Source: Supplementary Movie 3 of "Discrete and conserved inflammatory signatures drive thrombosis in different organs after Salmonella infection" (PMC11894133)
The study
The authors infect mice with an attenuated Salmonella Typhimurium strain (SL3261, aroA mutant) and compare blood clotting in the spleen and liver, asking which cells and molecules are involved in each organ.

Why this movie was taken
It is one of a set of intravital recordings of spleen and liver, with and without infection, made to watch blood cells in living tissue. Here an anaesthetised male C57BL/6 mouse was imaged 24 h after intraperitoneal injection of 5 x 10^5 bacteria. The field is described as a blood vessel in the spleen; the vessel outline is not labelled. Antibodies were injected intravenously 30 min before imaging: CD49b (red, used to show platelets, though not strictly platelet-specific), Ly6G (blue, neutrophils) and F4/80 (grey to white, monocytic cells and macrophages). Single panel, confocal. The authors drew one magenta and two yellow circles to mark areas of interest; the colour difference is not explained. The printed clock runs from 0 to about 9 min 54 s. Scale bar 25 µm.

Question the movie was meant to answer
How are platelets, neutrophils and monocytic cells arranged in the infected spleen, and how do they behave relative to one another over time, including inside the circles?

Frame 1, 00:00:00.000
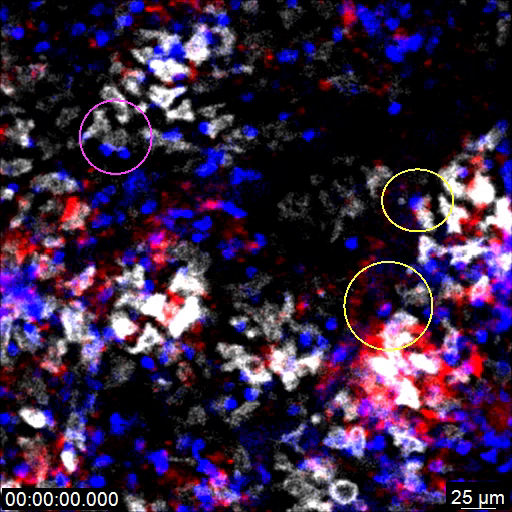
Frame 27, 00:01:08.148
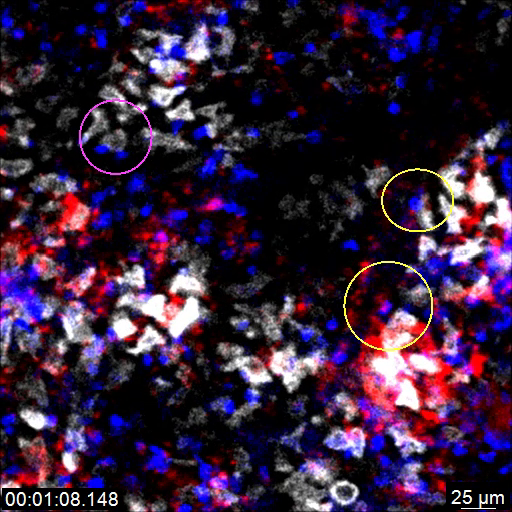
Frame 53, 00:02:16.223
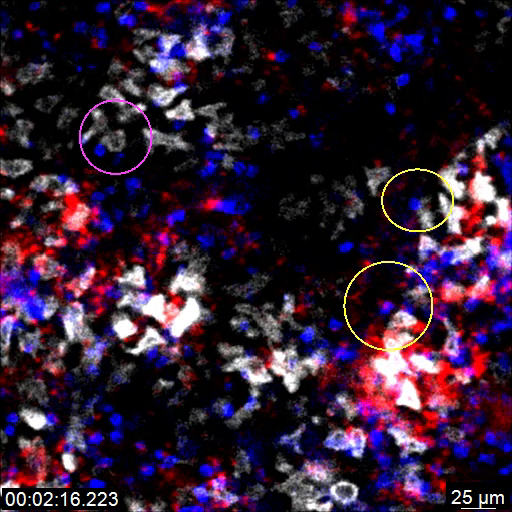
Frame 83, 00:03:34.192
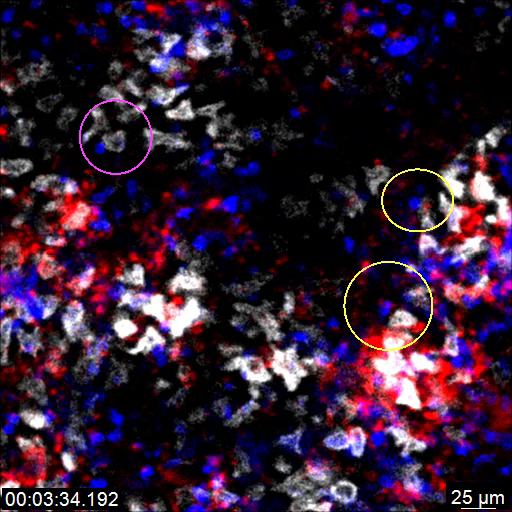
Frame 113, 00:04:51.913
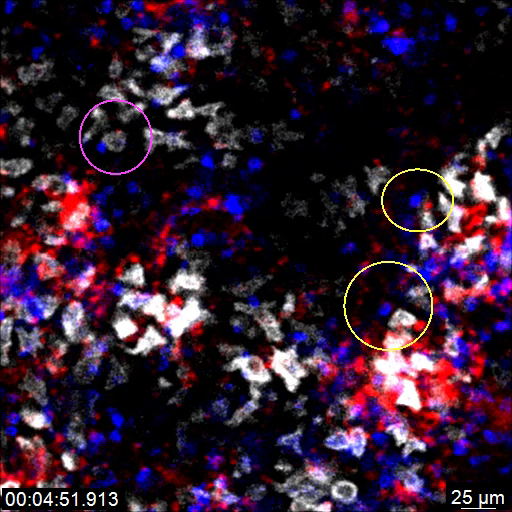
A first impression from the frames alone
One F4/80-positive cell becomes a local CD49b hub, covered from one pole outward. Seen: CD49b starts as a cap on one side of this cell, spreads over the cell body within the first minute, and later surrounds it and fills neighbouring gaps. Signal roughly doubles by 6:10 (earlier notes) while the cell stays in place and whole-field CD49b does not rise to match. Known: splenic macrophages can bind and take up platelets. Inference: platelets may be captured one after another on a single cell. The cell's own F4/80 signal also seems to brighten early, so part of the gain may come from the cell moving into focus.

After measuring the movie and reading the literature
Platelet-marker patch grows between spleen macrophages
In one movie of an infected mouse spleen, one patch of platelet-marker signal became stronger within minutes in the gaps around four neighbouring macrophage-type cells; the movie does not show that the named cell gathered it, and a small change of depth could account for part or all of it.

No z-stack, platelet-specific marker or vessel label exists for this field, so depth and cell identity cannot be settled. What follows concerns one patch in one movie.

The first reader pointed to one F4/80-positive cell that seemed to become a hub for CD49b. The cell is there, stays in place, and has a bright CD49b cap along one side from the first frame. Separating CD49b from F4/80 shows a local rise: about 1.5-fold over the body, nearly complete in 70 s, and up to 1.6-1.95-fold in the surrounding ring by 5-6 min, while whole-field CD49b stays nearly flat. This cell is among the top three gainers of 100 F4/80 objects. Drift and colour leakage do not explain it.

The 'hub' and 'from one pole outward' parts do not hold. All thirds of the body step up together between about 20 and 60 s. Unmixed CD49b is a network filling gaps between F4/80 outlines. The gain is nearly uniform out to 11 um and no higher in F4/80-rich pixels, though those are clipped. The largest ring gain surrounds a different cell just above; four F4/80 objects in all share the patch. The simplest reading is a growing extracellular patch, probably a platelet aggregate.

Several measurements go against growth. The named cell's F4/80 rises 27% while the typical object loses 23%. F4/80 in the nearby gaps and in one neighbour also rises. CD49b falls as strongly elsewhere in the field as it rises here, and the ring later declines. A local depth change is therefore a serious rival, at about 0.30. Against it, two neighbours lose F4/80 as they gain CD49b, and local structure is preserved.

The cell-level event repeated in 0 of 2 comparable 24 h movies. Slower platelet build-up occurred in 2 of 2 GPIb movies, including the uninfected mouse, where one site rose from 13 to 154 over about 65 min. Build-up during recording is thus not specific to infection; a contribution from the preparation is untested.

The source paper reports platelet-neutrophil-monocytic clusters as stills, without this time course, in the passages and in Figs. 2 and 8. Growth of CD49b aggregates from leukocytes was filmed in LPS-treated liver with the same antibody clone, and splenic platelet aggregates beside macrophages are known in LPS-treated rats. Only the setting is new. A fast z-stack with GPIb and a vessel label, in infected and uninfected spleens, would decide.

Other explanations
1. Local tilt or z-shift brings a pre-existing aggregate and this cell into the plane, or out-of-focus haze covers the body. Probability 0.30. For: the F4/80 rises above, a ring shape appearing late at one pole, the abrupt diffuse body gain at 20-60 s, matching CD49b losses elsewhere, and falling blue and grey over the field. Against: F4/80 structure is retained (corr 0.86 at 390 s), consecutive frames correlate 0.96-0.98, two neighbours' F4/80 falls while CD49b rises, and the ratio rises early.
2. The named cell itself captures platelets one after another (first reader). Probability 0.07. For: a cap touches it at frame 1 and it is a top-three gainer of 100. Against: no preference for its surface, no resolved front, a neighbour gains more, 0 of 2 comparable movies repeat it, and single arrivals cannot be seen at 9.7 s.
3. Build-up caused by imaging, surgery or antibody rather than infection. This is a possible cause of the best reading, not exclusive of it, and cannot be separated here: in the uninfected GPIb Movie 5, field red rises 0.8 to 9.7 and one site 13 to 154 over about 65 min.
4. Encoding, spectral bleed or lateral drift: 0.05. Argued against by; clipping and compression limit amplitudes only.

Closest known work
Nearest: PMC3176312 (opened at matched passages): mouse liver after LPS, same anti-CD49b clone and dose. Platelets first adhere to a neutrophil, then platelet-platelet binding enlarges the aggregate; platelets also adhere to Kupffer cells, and depleting either cell type inhibits aggregation. Same: live CD49b aggregates growing on or around leukocytes. Differs: liver and LPS, mainly neutrophils as anchor. What is left as new: only the setting (Salmonella-infected spleen, beside F4/80+ cells), in one patch.
PMC6927931 (opened at matched passages): LPS-treated rat spleen; large platelet aggregates associate with CD169+ marginal-zone macrophages and depend on macrophages there, less so in red pulp. Differs: fixed tissue, no kinetics.
PMC11894133 (source, opened): platelet-neutrophil-F4/80 clusters in infected spleen, without this time course.
PMC8564511 (abstract opening only): Kupffer cell CLEC4F and destruction of desialylated platelets.

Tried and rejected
Lateral drift (0-1 px). Red-to-grey leakage (median green 3-5 in pure-red pixels). Whole-field brightening (field CD49b nearly flat). Fixed proportion of CD49b to F4/80 (ratio rises early; later values are limited by clipping). A travelling front across the cell (about one frame of delay only). Movie 2 as the same recording as Movie 3 (correlation near 0). Movie 1 as an uninfected kinetic control (too short). The F4/80-object measure in Movies 5 and 6 is weak because colours and scale differ (30 and 4 objects); whole-field and patch measures were used instead. A depth change was not rejected.

